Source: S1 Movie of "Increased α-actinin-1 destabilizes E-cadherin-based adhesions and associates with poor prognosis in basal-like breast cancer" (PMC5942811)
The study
The authors change the level of α-actinin-1, a protein that cross-links actin filaments, in cultured mammary epithelial and breast cancer cells, and examine cell behaviour, the actin cytoskeleton and E-cadherin-based cell-cell adhesions.

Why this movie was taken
It is a wound healing assay. EpH4 mammary epithelial cells were grown to a confluent monolayer and scratched with a sterile tip. Left panel (labelled control): cells stably expressing GFP alone. Right panel (labelled α-actinin-1): cells stably expressing GFP-tagged human α-actinin-1. Two lines of each kind were made; which are shown is not stated. Imaging is phase contrast with a 10x objective, so there is no fluorescent marker and GFP is not shown. The text gives 24 h of imaging with one image per hour, but the file has 49 frames, so the interval between frames is uncertain. No clock or scale bar is visible in the frames supplied.

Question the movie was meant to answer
How do the cells at and behind the wound edges behave over time in each panel, and does this differ between control and α-actinin-1-expressing cells?

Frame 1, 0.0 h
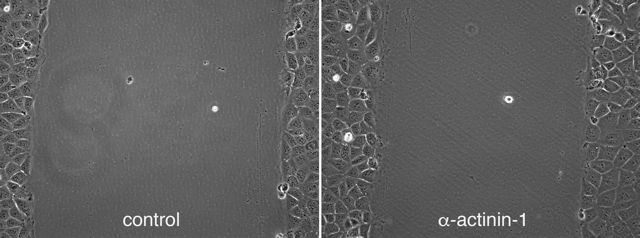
EpH4 cells form a mammary epithelial sheet in which E-cadherin junctions couple each cell's actin to its neighbours'. Both panels show this sheet as close-packed polygonal cells with phase-bright borders and dark nucleoli, and no open gaps behind the wound. In epithelia generally, a scratch removes contact on one side, so marginal cells push Arp2/3-driven lamellipodia onto the bare substrate, grip it through integrin adhesions, and pull followers along through their junctions. α-Actinin-1 cross-links actin filaments in stress fibres, at focal adhesions and near junctions, so extra protein could alter protrusion, traction or the cohesion that keeps migration collective. The movie tests which of these shows up as behaviour.

The sheets appear freshly wounded and not yet migrating. Their margins are fairly straight, and most edge cells keep the compact shape of those behind, with only thin or ragged rims and no broad lamellipodia. Rounded, bright cells along the edges are probably scratch-damaged; those lying over the intact α-actinin-1 sheet could be dividing, dying or loosely attached. Both genotypes begin cohesive, with no clear difference in junctions, though cells on the far bank of the α-actinin-1 wound look somewhat larger. That wound is also about a sixth narrower, so edge advance is a fairer comparison than closure.

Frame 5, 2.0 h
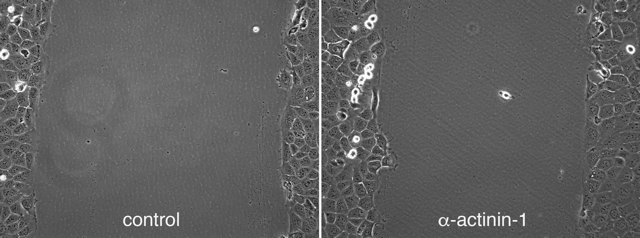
Both sheets are still in the lag phase before collective migration: their margins have barely advanced after 2 h, but individual edge cells are beginning to protrude. A control edge cell spreads a ragged fan onto the bare substrate by about 1 h and keeps it, and a cell on the near bank of the α-actinin-1 wound bulges outward by 2 h. These are probably lamellipodia gripping through new adhesions, with the cells still joined to the sheet. Just above that bulge, a narrow marginal cell lies parallel to the wound, perhaps under tension or rounding.

The sharper change is division starting at the edges. Beside the control fan cell, an edge cell contracts into a bright spindle at 0.5 h, is two dark bodies at 1 h and two flat neighbours by 1.5 h, so it probably divided and both daughters re-adhered within about an hour. At and just behind the near α-actinin-1 edge, a burst of bright, rounded cells appears at 1.5 h, several of them paired by 2 h. Rapid rounding followed by pairing suggests mitosis, although detachment could contribute. By contrast, two spheres over the α-actinin-1 sheet stay round throughout, so are more likely loose or dying. No difference in advance is yet clear.

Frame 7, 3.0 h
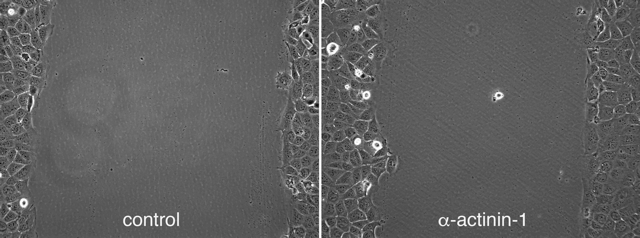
Both sheets are still in the lag phase, with little net advance of either margin, but they are remodelling. The row of rounded cells behind the near α-actinin-1 edge is gone by 2.5 h, replaced by flat, small or narrow cells in a continuous layer. That strengthens the mitosis reading: daughters probably re-adhered and respread, although some loss into the medium cannot be excluded. The narrow marginal cell also disappears as a distinct shape, leaving a thin flat rim, so it probably respread.

Rounding continues in both genotypes: a large, spread α-actinin-1 cell contracts into a bright sphere by 2.5 h, and others round by 3 h, as does a control edge cell. Small spheres over the α-actinin-1 sheet persist unchanged, as expected of dying or loose cells.

The bulging α-actinin-1 cell edges slightly outward beside a concave margin, suggesting local traction, whereas the control fan cell keeps its spiky rim without advancing. One protruding cell per panel cannot establish a genotype difference.

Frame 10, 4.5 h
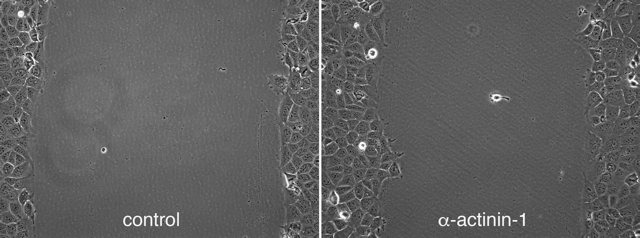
Both sheets are still in the lag phase: their edges hold position, but a few leading cells now pull further out while division continues behind them. The control fan cell broadens its spiky lamellipodium and shifts its nucleus slightly outward, yet stays attached at its rear. On the near α-actinin-1 bank, the bulge sharpens into spiky protrusions from more than one edge cell by 4.5 h. These are probably small leader groups whose adhesions hold long enough to transmit traction, and both genotypes form them.

The clearest event is in the α-actinin-1 sheet. A large sphere resolves into a bright cluster by 3.5 h, then into two flattening neighbours at 4 h, strong evidence of mitosis. Other rounded cells respread too, while an α-actinin-1 edge cell contracts at 4 h and is spherical by 4.5 h, briefly giving up its part of the front. Two small spheres persist, still suggesting loose or dying cells. An isolated cell in that wound elongates, rounds and extends a thin process, so it is probably alive.

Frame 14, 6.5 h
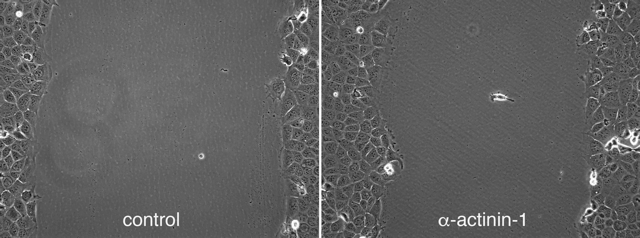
Neither sheet is advancing measurably yet, and turnover within the cells limits their front. In the α-actinin-1 sheet, a leader cell in the near-bank bulge contracts at 6 h and is a bright, two-lobed body by 6.5 h, leaving a thin curved rim. On the far bank, an edge cell pulls in at 6 h, leaving a concave margin, and becomes a bright doublet by 6.5 h. Both are probably mitoses: cells take apart their focal adhesions as they enter division (PMC9106588), so they briefly stop pulling and the front dents.

Other far-bank cells contract into an irregular bright cluster that extends back into the sheet. Division, death or strained junctions could each explain it, so it is not yet evidence of weakened cohesion.

The control fan cell draws in the long point it held at 6 h and rounds up, keeping thin spikes around its rim without advancing, so protrusion has not yet become sustained migration. Some control cells also round. The isolated α-actinin-1 cell shortens and re-elongates almost in place, so it is active but not migrating persistently.

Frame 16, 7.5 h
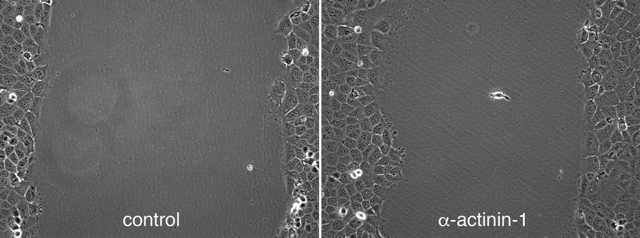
The α-actinin-1 sheet is rebuilding its front as rounded cells respread. By 7 h, flat cells have replaced the near-bank leader's doublet, and the bulge again carries a spiky rim. On the far bank, small narrow cells take the place of the edge doublet, filling the dent. This supports mitosis: daughters probably rebuild adhesions and resume traction, and the far margin now creeps slightly outward behind a thin, flat lamella. The irregular far-bank cluster also relaxes into largely continuous epithelium within half an hour, which argues against mass death or lasting junction failure. New rounded cells and doublets appear behind the near edge.

Control cells now contract too: by 7.5 h, irregular bright clusters with dark cell bodies form on both banks. Such clusters are therefore not specific to α-actinin-1; division, death or transient contraction remain possible. The control fan cell stays in place, and the isolated α-actinin-1 cell shortens and re-elongates without travelling. Neither genotype yet shows sustained, sheet-wide migration.

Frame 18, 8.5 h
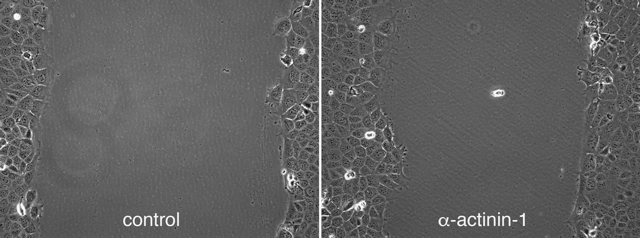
Control cells now show the same reversible contraction and recovery seen in the α-actinin-1 sheet. By 8 h, most of the far-bank clusters have given way to small, close-packed flat cells in continuous epithelium, so lasting junction failure is unlikely there too. The small cells favour division with respreading, although loss of some cells remains possible. A control edge cell then contracts at 8 h and is a two-lobed body by 8.5 h, probably another mitosis. The small sphere nearing it drifts across open substrate without spreading, so it is probably loose.

In the α-actinin-1 sheet, earlier doublets flatten by 8 h, and a new oval body and doublet appear by 8.5 h. Its upper far-bank cells contract into bright strands, perhaps a local pull on still-connected neighbours.

The control fan cell re-extends its rim and the α-actinin-1 bulge keeps its spikes, but both margins advance little. The isolated α-actinin-1 cell shortens into a compact oval without migrating.

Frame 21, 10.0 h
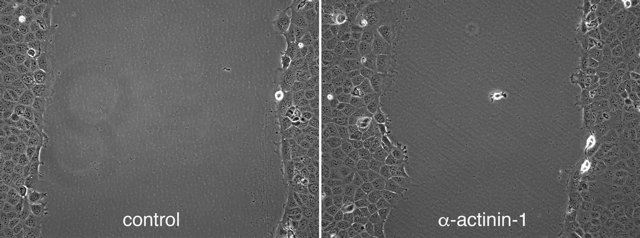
Three of the four margins now start to move while leading cells are still lost and rebuilt. The near edges of both sheets and the far α-actinin-1 edge each gain about half a cell width, whereas the far control edge hardly moves. There the control fan cell, spread through 9.5 h, becomes a bright sphere by 10 h, giving up its protrusion. It may be entering mitosis, but detachment or death would look similar until it divides or fails to respread.

The clearest division is at the near α-actinin-1 edge: a cell rounds at 9 h, forms a doublet along the margin at 9.5 h, then becomes two narrow, flattening cells still joined to the sheet. Just behind, a rounded cell becomes a lobed cluster, then a partly flattened body, which fits division less cleanly and could be blebbing. The control edge doublet of 8.5 h flattens into the sheet by 9.5 h, as mitosis predicts; granular bodies remain there, but similar remains had marked this stretch since the first hours, so they are not evidence that it died.

On the far α-actinin-1 bank, the upper strands relax, indicating reversible contraction. Lower down, two edge cells are bright and contracted by 10 h, while a thin lamella beyond them creeps outward. The isolated cell stays put.

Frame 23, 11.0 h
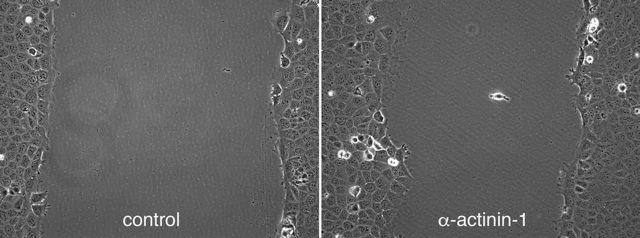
Division is still turning over leading cells in both sheets, and several rounded cells now resolve. The rounded control edge cell forms a doublet along the margin by 10.5 h, then two irregular, flattening bodies by 11 h. This favours mitosis over simple detachment. On the near control bank, a pair of neighbouring edge cells extends spiky rims, probably a new leader group.

On the far α-actinin-1 bank, the two contracted edge cells lengthen along the margin by 10.5 h and are flat by 11 h, so their contraction was reversible. Lower down, the lamella edges outward; higher up, the margin curves inward beside a spiky protrusion, as expected if cortical actin pulls between anchored points. The near-bank lobed body flattens, making death less likely. New doublets and contracted cells appear around it, including one just behind the bulge, whose spiky rim persists. The near edges of the two sheets are level, but the far α-actinin-1 edge has now gained about one cell width since the scratch and the far control edge less than half of one.

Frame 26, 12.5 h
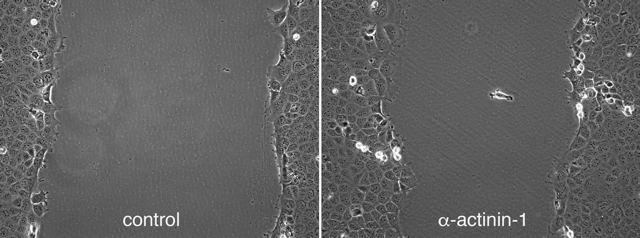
Clustered divisions dominate the near α-actinin-1 edge, following a repeatable sequence of rounding, pairing and respreading in about an hour. An edge cell rounded at 11 h is a doublet at 11.5 h and a small, flattening pair by 12 h. A second, lower on the margin, rounds at 11.5 h, pairs at 12 h and flattens by 12.5 h. This strengthens the mitosis reading. New doublets at 12.5 h arise among cells that contracted at 12 h; they are probably neighbours, since fresh daughters could hardly divide again so soon.

On the far α-actinin-1 bank, a rounded cell also pairs, then contracted cells form a chain from the margin into the sheet. Division and pulling through junctions could both contribute, but no hole opens.

Control cells contract at the near edge too, while both control margins become more spiky and each gains about half a cell width. The α-actinin-1 edges gain about as much, so the far one keeps its lead of nearly a cell width over its control counterpart while the near edges stay level. The isolated α-actinin-1 cell shortens and re-elongates in place, without persistent migration.

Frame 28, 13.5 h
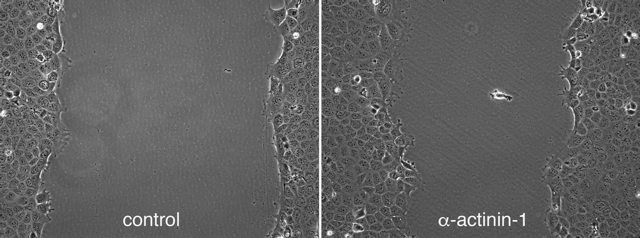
Daughter cells are rejoining the sheet in both genotypes, and the edges gain slightly as they do. Near the α-actinin-1 bulge, the three bright doublets become narrow, dark pairs by 13 h and mostly fit among flat neighbours by 13.5 h, so mitotic exit and re-adhesion are quick. A contracted edge cell just above follows, pairing at 13 h and flattening by 13.5 h. One neighbouring doublet instead leaves a single rounded body at 13.5 h; perhaps one daughter respread first, or was lost.

The far α-actinin-1 chain passes through small, dark cells into continuous epithelium, favouring division over lasting junction strain. That margin forms smooth concave arcs between spiky anchors, probably actin cables under tension, while its lower lamella creeps outward.

Controls do likewise. A near-bank doublet flattens, and a far-bank cell with a dark bar, possibly aligned chromosomes, is replaced by two small cells. Previously contracted near-edge cells respread as that margin advances behind thin lamellae. The near edges of the two sheets are still level, while the far α-actinin-1 edge now leads the far control edge by more than a cell width.

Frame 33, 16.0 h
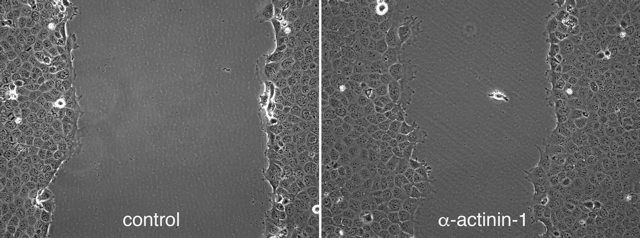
Both sheets speed up into sustained collective advance, with followers moving up and no gap opening behind the edge. All four margins gain ground. The far α-actinin-1 edge gains most, about one and a half cell widths, while the near edges of both sheets each gain about one and the far control edge just under one. This widens the lead that the far α-actinin-1 edge had already built, but one bank cannot establish a genotype effect. There, the deep concave arcs flatten between 14 and 15.5 h and a lower leader keeps a pointed protrusion, as expected if lamellipodial traction plus actin-cable tension draw lagging cells forward.

Division continues without stopping the front: two α-actinin-1 doublets behind the bulge flatten within about half an hour. A large near-edge α-actinin-1 cell and another large cell deep in the far control bank are both spherical by 16 h, probably entering mitosis. A contracted far-bank control edge cell respreads by 15 h, but its neighbours contract into a bright strip along the margin, and a near-bank edge cell pulls in by 16 h. The isolated α-actinin-1 cell still does not migrate, so advance belongs to the connected sheet.

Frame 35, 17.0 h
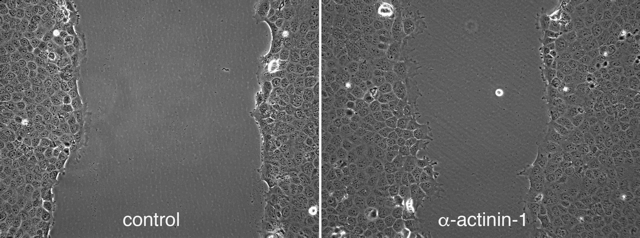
Both connected sheets keep advancing while cells divide at and just behind their edges. All four margins gain by a similar amount, less than a cell width, so the far α-actinin-1 edge holds its lead without extending it. The near α-actinin-1 margin stays spiky, while its far margin and both control margins are mostly smoother, so edge shape does not sort cleanly by genotype.

Contraction at the control edges was reversible: the far strip relaxes by 16.5 h and that front moves outward, although a cell just behind it rounds by 17 h. The deep arc above persists, probably held by an actin cable. A rounded near-bank control cell becomes a cluster, then flattens.

Two unusually large cells instead stay round. The one near the α-actinin-1 edge splits into several lobes at 16.5 h but is a single bright oval again by 17 h, so its cleavage probably failed or was only blebbing; the one deep in the far control bank remains a sphere. Two smaller α-actinin-1 cells that contracted by 16.5 h leave small dark pairs by 17 h. The isolated cell shortens, then becomes a smooth sphere, so it may be dividing, dying or detaching.

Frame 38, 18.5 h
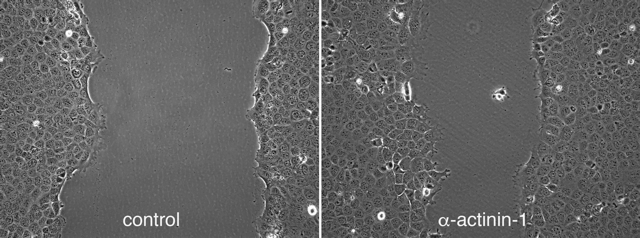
Both sheets keep advancing as continuous epithelia, but the near control bank now gains most, its mid-section swelling outward behind spiky lamellae. It pulls ahead of the near α-actinin-1 edge, while the far control edge barely moves and falls further behind the far α-actinin-1 edge, so summed over both banks the sheets gain about equally. A smooth arc forms above the near control bulge, probably an actin cable strung between faster-moving cells.

The isolated α-actinin-1 cell becomes a doublet by 17.5 h, then a lobed body with fine processes, so its rounding was probably mitosis, and its daughters are starting to re-adhere.

The two large round cells divide abnormally, if at all. The control one splits into several lobes at 17.5 h but is one sphere again at 18 h, suggesting a multipolar cleavage that regressed. The one near the α-actinin-1 edge stays a single bright body to 18 h, then flattens by 18.5 h beside a bright remnant, after more than two hours round.

Behind that margin, a cell shows a dark bar at 18 h, possibly aligned chromosomes, where contracted cells lie at 18.5 h. Bright borders run through their neighbours, perhaps junctions under strain, yet no hole opens. Two edge cells contract by 18.5 h.

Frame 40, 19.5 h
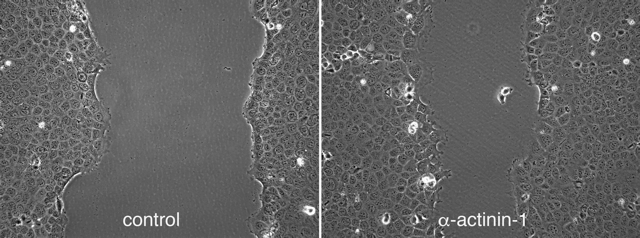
Both sheets keep advancing as connected epithelia, and leading cells in the α-actinin-1 sheet still divide as they go. All four margins gain about half a cell width, so the standing order does not change: the far α-actinin-1 edge stays ahead of its control counterpart and the near one slightly behind. The near control bulge pushes on behind thin lamellae while the arc below it lags and deepens, probably because an actin cable spans cells with less traction.

On the near α-actinin-1 bank, a contracted edge cell becomes a sphere by 19 h and a doublet by 19.5 h, probably a mitosis. A sphere deeper in the sheet pairs by 19 h. The bright borders behind the margin shift edgeward, then mostly fade as small flat cells fill in, so any strain there was transient and the junctions held. Two large lobed bodies near that edge at 19.5 h could be dividing or blebbing. Higher up, contracted cells form a bright chain without opening a hole. The far margin acquires a smooth arc where it was straighter.

The isolated pair elongates and begins separating, supporting mitosis. The large far-bank control cell stays rounded.

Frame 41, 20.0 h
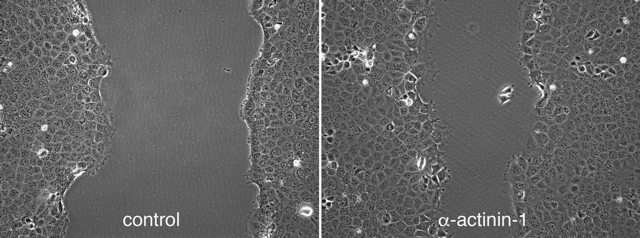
Both sheets keep creeping forward as connected epithelia, gaining equally and by less than a cell width, while the near α-actinin-1 edge reabsorbs dividing cells. The upper of the two lobed bodies there is replaced by small, flat polygonal cells, which favours mitosis over death. The lower gives way to small, dark, contracted cells, probably daughters mixed with neighbours; a bright oval just above could be another division or a displaced product of it. The edge doublet also becomes small cells along the margin, beside one still-rounded body, so respreading is uneven.

Farther back, the α-actinin-1 chain persists as a net of contracted cells with bright borders, and a similar short row appears on the far bank, where a sphere has also become a narrow pair. Division and junctional pulling both remain possible, but no hole opens.

The isolated pair lies side by side as two narrow cells, so both daughters probably survive. In the control, a near-bank edge cell rounds at the upper end of the smooth arc.

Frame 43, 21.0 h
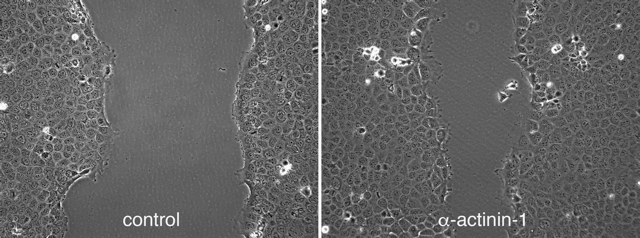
Both sheets keep moving as connected epithelia, and the α-actinin-1 sheet now gives direct evidence of division. Well behind its near edge, a cell with a dark bar at 20.5 h, probably aligned chromosomes, becomes two small, dark bodies side by side by 21 h, consistent with chromosome separation and cytokinesis without the neighbours parting.

Much of the near-bank chain relaxes into flat epithelium, but adjoining cells contract into bright, lobed bodies, so division, blebbing or death all remain possible there. On the far bank, a contracted edge cell lengthens along the margin and flattens, while a new cluster contracts just behind it. The small, dark cells at the lower near edge respread.

The isolated pair moves apart, supporting two viable daughters. Far edges gain more than near ones in both genotypes, and both α-actinin-1 edges gain somewhat more than their counterparts this hour, mainly because the near control edge almost pauses. That edge straightens as its arc moves forward and the rounded cell there narrows and partly flattens. One far-bank control body enlarges into irregular lobes, suggesting death, while the large control cell that had stayed round for about five hours flattens by 20.5 h under one outline enclosing several dark bodies, probably a multinucleate cell after failed division.

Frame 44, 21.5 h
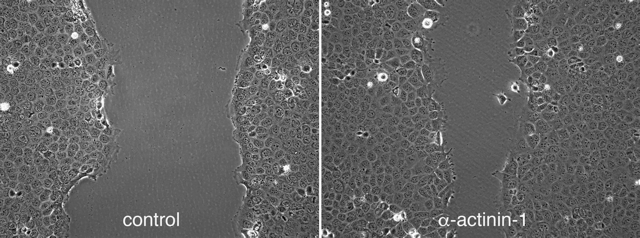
Division keeps feeding both advancing sheets, and the α-actinin-1 epithelium reabsorbs its contracted cells quickly. The bright, lobed bodies behind its near edge give way within half an hour to flat cells and a few small, dark ones, favouring mitosis over death, although some cell loss cannot be excluded. Deeper in the sheet, a dark, contracted cell becomes two bodies side by side, probably cytokinesis, while the pair from 21.0 h has already flattened among intact neighbours. A neighbouring rounded cell becomes a bright sphere, as does one at the near edge, probably entering mitosis. The far-bank clusters only partly relax, leaving small contracted cells with no hole between them.

Controls show the other half of the cycle: cells contract along the near edge and within the far bank, yet no hole opens. The irregular far-bank body shrinks but remains bright, so death is still plausible.

The isolated daughters separate further and become more compact, one close to the far margin. All edges gain only slightly, and by similar amounts in the two sheets.

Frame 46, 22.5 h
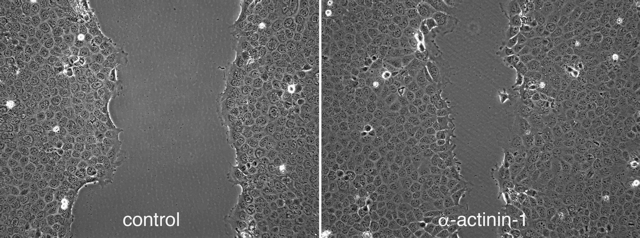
Leading cells in the α-actinin-1 sheet are dividing without giving up the front, the clearest case yet of division and advance proceeding together. A near-edge cell contracted at 21.5 h becomes a doublet along the margin at 22 h and two small, flat cells by 22.5 h, while the spiky rim ahead of them persists and moves outward. Its neighbours probably keep traction on the substrate while the dividing cell lets go. Farther up, a sphere pairs and flattens, and the next cell rounds at 22 h and pairs by 22.5 h. A far-bank leader also contracts into a lobed doublet, then flattens.

One isolated daughter reaches the far margin and flattens against it, probably forming new junctions, so cohesion can apparently be re-established; the other stays apart.

Control near-edge contraction relaxes into a smooth arc, probably an actin cable, and a lower edge cell rounds and pairs. All margins advance about half a cell width, equally in the two sheets.

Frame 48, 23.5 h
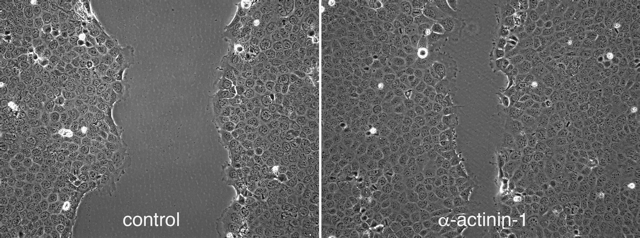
The α-actinin-1 sheet now recovers both products of its isolated division: the second daughter contacts the far margin by 23 h and lies flattened along it by 23.5 h, probably making new junctions as the advancing edge meets it. Near-bank turnover also continues. The upper-edge doublet is replaced by flatter cells by 23 h, then a cell close by rounds into a large bright sphere with trailing threads, probably retraction fibres of mitotic entry. On the upper far edge, rounded marginal cells include one with a dark bar, possibly aligned chromosomes. The lower far edge erupts into a lobed cluster at 23 h that largely subsides, leaving a bright body, so division or partial cell loss are both possible.

Control near-bank contracted cells flatten while new ones appear. The smooth arc there shortens, as actin-cable tension with advancing neighbours would predict. The lower control doublet does not separate: by 23 h it is a single rounded body again and stays so, suggesting that its cleavage furrow regressed or that it is dying. Both sheets advance by about one cell width, summed over their two edges, with little difference between them.

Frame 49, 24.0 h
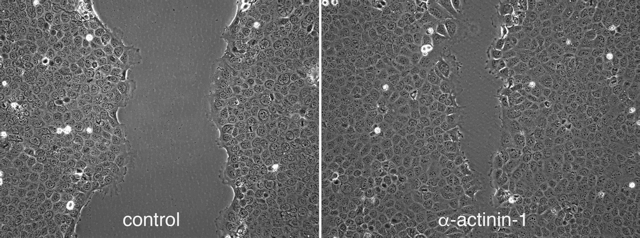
Both sheets end the recording still migrating collectively, with open wounds and division continuing inside intact epithelium. The clearest division is now in the control: a contracted cell well behind the near edge becomes two small, dark bodies side by side, probably cytokinesis with neighbours still attached. The bright chain above it relaxes into mostly flat cells, so that contraction was reversible. At the margin, thin lamellae extend outward while the smooth arc between them shortens, consistent with crawling neighbours and a tensioned actin cable together drawing in the lagging stretch. An elongated bright body over the sheet separates into two spheres without spreading, so division and dying material both remain possible.

In the α-actinin-1 sheet, the large near-edge sphere becomes a doublet, supporting mitotic entry at 23.5 h. Upper far-edge cells partly flatten and fill a dent, and the lower cluster largely relaxes. Its wound has closed by about 84% against 62% in the control, but began narrower; summed over both edges its sheet advanced about a sixth farther, entirely from the far bank, since its near edge ended slightly behind the control's. Cohesion looks the same in both fields.

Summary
EpH4 cells close the wound as a connected epithelium: edge cells crawl onto bare substrate, junctions hold followers in place, and divisions replenish the sheet. Both sheets lagged to about 7.5 h while individual edge cells protruded and others rounded, divided and respread. They then sped up gradually and advanced about twice as fast after 13.5 h as between 7.5 and 13.5 h. Cells farther back moved almost as fast as those near the edge and in the same direction, and no lasting holes opened. Thin lamellae led the edges. Lagging stretches formed smooth concave arcs, probably tensioned actin cables, as on inward-curved gap edges elsewhere (PMC4510701); they often shortened as neighbours moved forward. Dividing edge cells left brief dents but usually rejoined the margin within about an hour. A few divisions apparently failed in both sheets: two unusually large cells stayed round for about two and a half to five hours, split into lobes and became one body again. Some bright bodies persisted, so some cells probably died. Both wounds were still open at 24 h. If imaging was hourly, all these times double, although round-to-respread in about an hour suits the half-hour reading better.

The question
The movie answers it partly. Cells in both panels migrate collectively, stay cohesive and divide at and behind the edge. Summed over both banks, the α-actinin-1 sheet advanced about a sixth to a quarter farther, depending on how the edge is traced. The lead is roughly two cell widths, was built mostly between 7.5 and 16 h, and changed little afterwards, when the sheets advanced at similar rates. It comes entirely from the far bank, which outran the far control edge by about half; the near α-actinin-1 edge finished slightly behind its control. The narrower final α-actinin-1 gap also reflects a narrower starting wound. One field per genotype, different starting cell sizes on the far banks, and banks that disagree prevent attributing the lead to α-actinin-1. Phase contrast cannot show actin or E-cadherin, so cohesion is inferred from continuity and shared movement alone.

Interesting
1. Advance accelerates after repeated divisions, and cells in all four banks become smaller and more crowded, by roughly a third in area, even as the sheets spread. Proliferation may help push the sheet outward, or division and motility may simply share a recovery time. The acceleration is clear; the cause is uncertain. Blocking division and tracking cell density and velocity would test it.

2. The isolated α-actinin-1 cell elongated and shortened without travelling far, probably divided around 17.5 h, and both daughters met the far margin by 23.5 h. Persistent migration may need neighbour contact. Confidence is high for contact, low for that rule, from one cell. Tracking many single and sheet cells, with E-cadherin imaging or blockade, would test migration and junction re-formation.

3. At 24.0 h, smooth arcs are more prominent in controls, whereas α-actinin-1 margins are mostly thin and ragged. Extra cross-linker could shift actin from cables toward protrusions, but arcs appeared in both genotypes earlier, so confidence is low. Imaging actin and myosin, cutting arcs by laser, and scoring many edges blind would test it.

